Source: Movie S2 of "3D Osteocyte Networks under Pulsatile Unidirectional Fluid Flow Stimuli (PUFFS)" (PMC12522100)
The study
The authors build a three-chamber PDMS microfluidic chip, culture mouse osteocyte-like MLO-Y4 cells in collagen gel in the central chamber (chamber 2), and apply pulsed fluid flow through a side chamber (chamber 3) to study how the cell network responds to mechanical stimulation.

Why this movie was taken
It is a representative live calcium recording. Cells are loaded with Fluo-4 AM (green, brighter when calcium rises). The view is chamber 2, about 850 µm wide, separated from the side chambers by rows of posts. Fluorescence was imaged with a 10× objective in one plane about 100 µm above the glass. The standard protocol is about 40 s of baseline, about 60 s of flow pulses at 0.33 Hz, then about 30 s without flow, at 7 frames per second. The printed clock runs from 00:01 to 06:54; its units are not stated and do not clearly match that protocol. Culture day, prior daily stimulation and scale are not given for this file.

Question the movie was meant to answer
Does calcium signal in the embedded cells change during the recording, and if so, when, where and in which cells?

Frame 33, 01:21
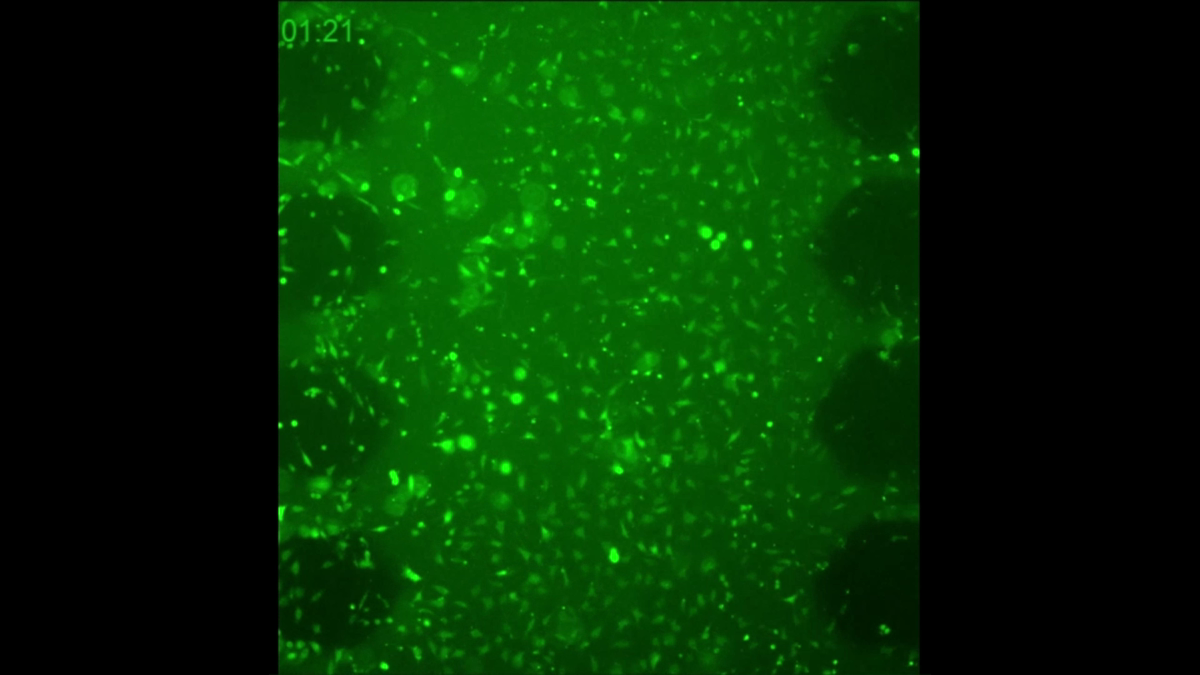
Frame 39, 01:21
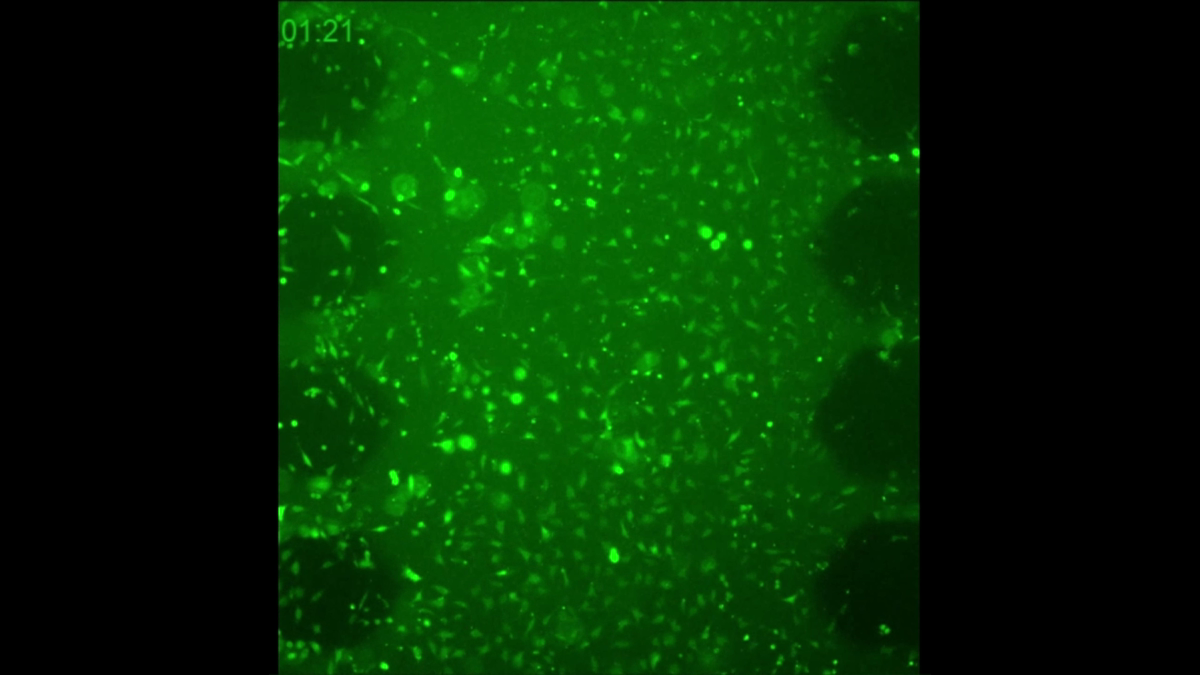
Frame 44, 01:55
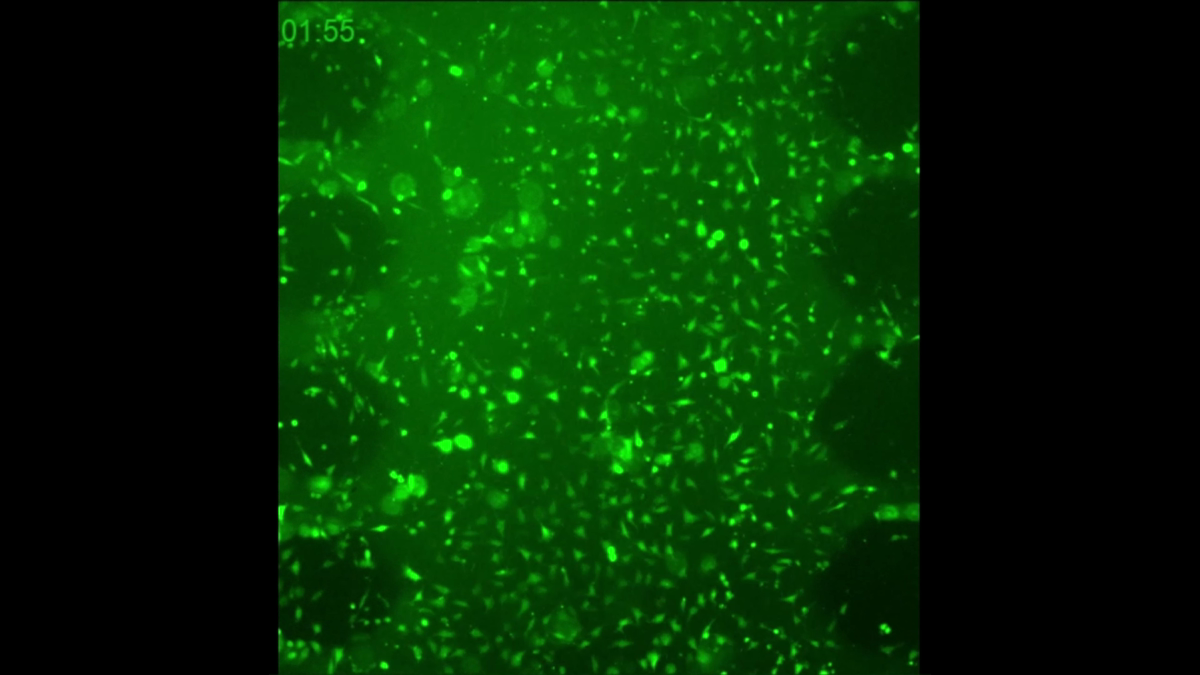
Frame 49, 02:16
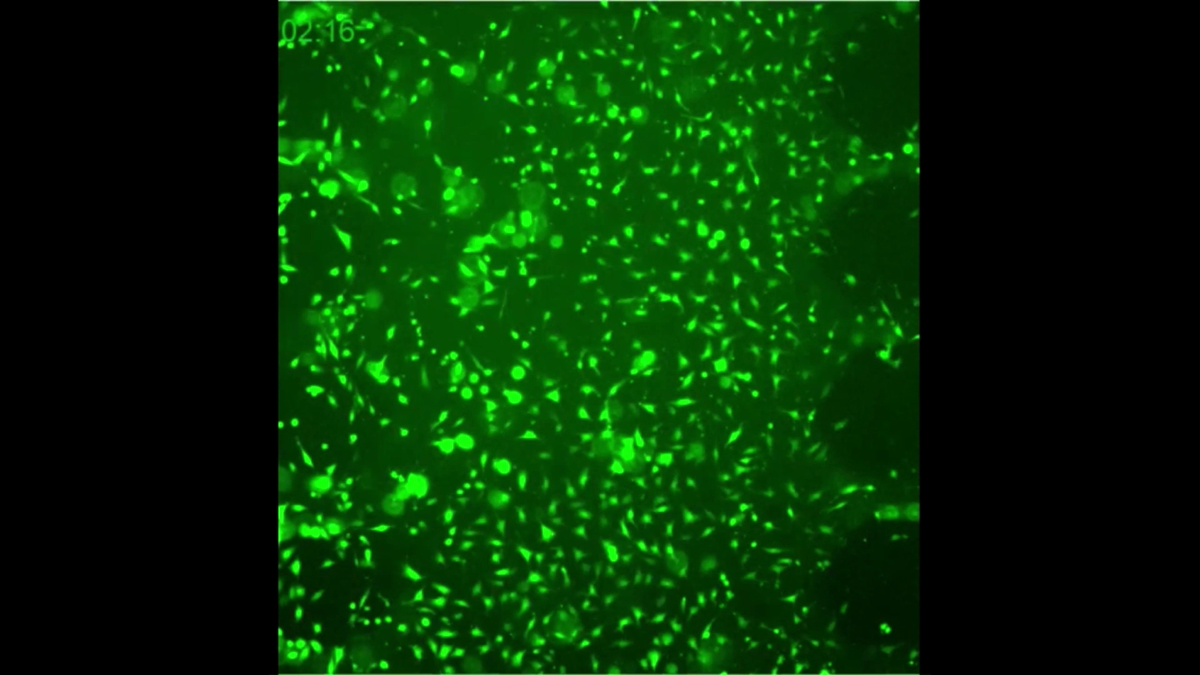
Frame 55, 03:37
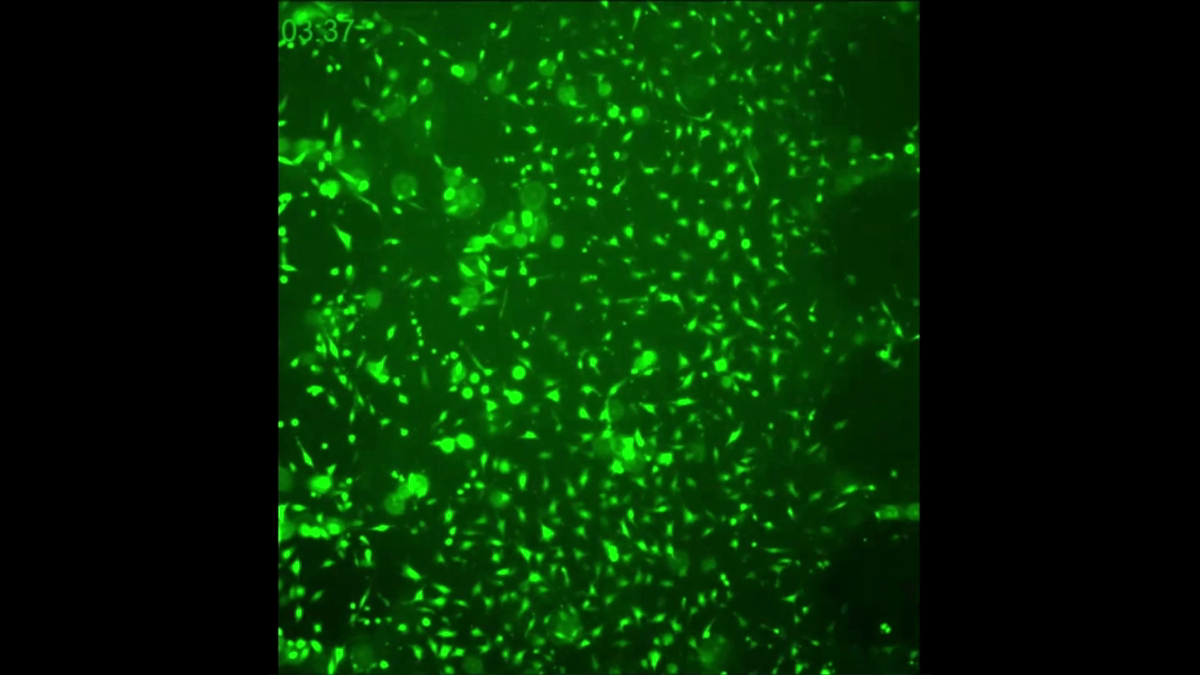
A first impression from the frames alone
Gel haze clears as the cells brighten, possibly an accidental tracer of fluid entering the matrix. Frames: haze drops in the same steps as the cells rise. At the first 01:55 picture it has fallen on the sparser side but remains toward the denser side, where cells are still dim. Inference: if the haze were mainly light from out-of-focus cells, a network-wide rise should increase it, so the opposite sign suggests leaked dye outside cells being washed away, or a depth change. Washout would mean that new fluid penetrates the gel, and the calcium front could be triggered by what that fluid carries or dilutes as well as by force.

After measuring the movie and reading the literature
Green haze leaves gel as cells brighten
In one recording, a green haze between the cells clears from the pumped side as the cells begin to brighten, most likely leftover dye being washed out, but whether the arriving fluid sets off the calcium rise is not settled.

No tracer, z-stack, matched-medium flow or raw time series is available, so the source of the haze and its link to calcium are inferred from one compressed slideshow. Pumping beside a gel can both deform it and replace the fluid around the cells; the question is whether this movie shows the second process.

What is seen is clear. Between frames 39 and 48 the glow between cells falls, first in the right and lower gel, then in the upper left, behind a slanted boundary. Three of three right posts lose at most 1.6 units; the one left post measured loses 5.4, mostly as its neighbouring gel clears. A gain change cannot explain this sequence. The declines at frame 33 and after frame 55 also affect posts and are mostly a different matter.

Washout of dye outside the cells, driven from chamber 3, is the best account. The direction fits the paper, dye was loaded through the side chambers, and a related dye can leak and glow outside cells. A film above the gel, a focus change or squeezing of fluid remain possible. Compact spots do widen by frame 48.

The timing is less certain than it first appears. The half-cleared line is ahead of the cells' half-rise line in 9 of 9 bands, clearly in 8. But weak rises are already common in the uncleared upper gel, so onset order there is unresolved; the cells may also just be slow to reach half-rise.

On triggering, the evidence is mixed. Overall, cleared areas hold many more newly risen cells, 72% of 181 against 20% of 70, but cleared areas are also closer to the pump. At matched distance, 66 lower cells in 93% cleared gel and 61 upper cells in 20% cleared gel had risen alike, 0.17 and 0.20 of final. Correcting for earlier activity moves the result slightly the other way, not significantly, and the lower cells rise more afterwards. Local fluid arrival is therefore neither established nor excluded as a trigger.

Figure 8A shows the early haze without comment in the passages read. Tracer transport through collagen and the coupling of force with chemical supply are known. What remains new is the two-front comparison in one field, plus a caution about subtracting a cell-free background that changes at different times in different places. Repetition could not be tested in the two other movies.

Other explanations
1. Focus or depth change: about 10% as main cause. For: width of 37 selected compact puncta rises from 5.4 to 8.4 px (frames 20-48), though some may be responding cells. Against: it would not easily make a slanted front clearing one side at a time. Not excluded as a contributor.
2. Dye film above or below the gel being replaced, instead of pore fluid: about 30%, counted inside washout; one widefield plane cannot separate them.
3. Gain, bleaching or display scaling: rejected as the cause of the frames 40-48 front; likely for much of the later decline.
4. Loss of dye brightness outside cells without dye removal, e.g. less calcium: about 10%.
5. Fluid squeezed out by compression: about 10%.
6. Separate question, arriving fluid triggers cells locally: about 30%. The unmatched association supports it; the matched comparison does not. A chemical, pressure or deformation signal beginning at the chamber edge remains open.

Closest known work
Nearest opened: PMC12522100 (source): same recording and right-to-left calcium wave; does not, in passages read, describe the haze front. 
PMC7617951 (opened, passages): labelled solute carried by flow and diffusion through collagen in a similar chip; deliberate tracer, no calcium. 
PMC3901127 (opened, passages): force and chemical transport are coupled under flow; cites Riddle et al. for stronger calcium and ATP responses with greater transport at equal shear; no dye front in 3D osteocyte gel. 
PMC13080768 (opened, passages): later chip of the same type, Rhod-3, dye washed, cell-free background; no haze front in passages read. 
PMC6190056 (opened, passages): separates shear from ATP in endothelial cells. 
PMC4078004 (opened, passages): related dye Fluo-8 leaks from red cells and can glow outside them. 
PMC12649886 (opened, passages): 3D osteocyte calcium under flow with motion-affected baseline. 
Left as new: only the comparison of a probable dye-clearing front with a calcium front in one field.

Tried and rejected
Cell-by-cell correlation at frame 45: rho 0.35 (n=400), partial rho -0.06 after position. Vertical strips: 1 of 9 positive (rho 0.42, p=0.007), 8 of 9 not significant. Front positions across 9 bands: rho 0.32, p=0.41, inconclusive. Off-diagonal counts: 72 of 215 mostly cleared cells had risen little, but 5 of 50 uncleared cells had already risen strongly; at a lower threshold 25 of 70 uncleared cells were on, some already at frame 39. Raw cell rise, binned without position matching, increases with clearing (3, 4, 12, 17, then 9 units). Post-edge sharpness not used, since haze loss changes it. Movie clock and Figure 8A times could not be reconciled, so no speed is given. Lateral drift about 2 px or less.

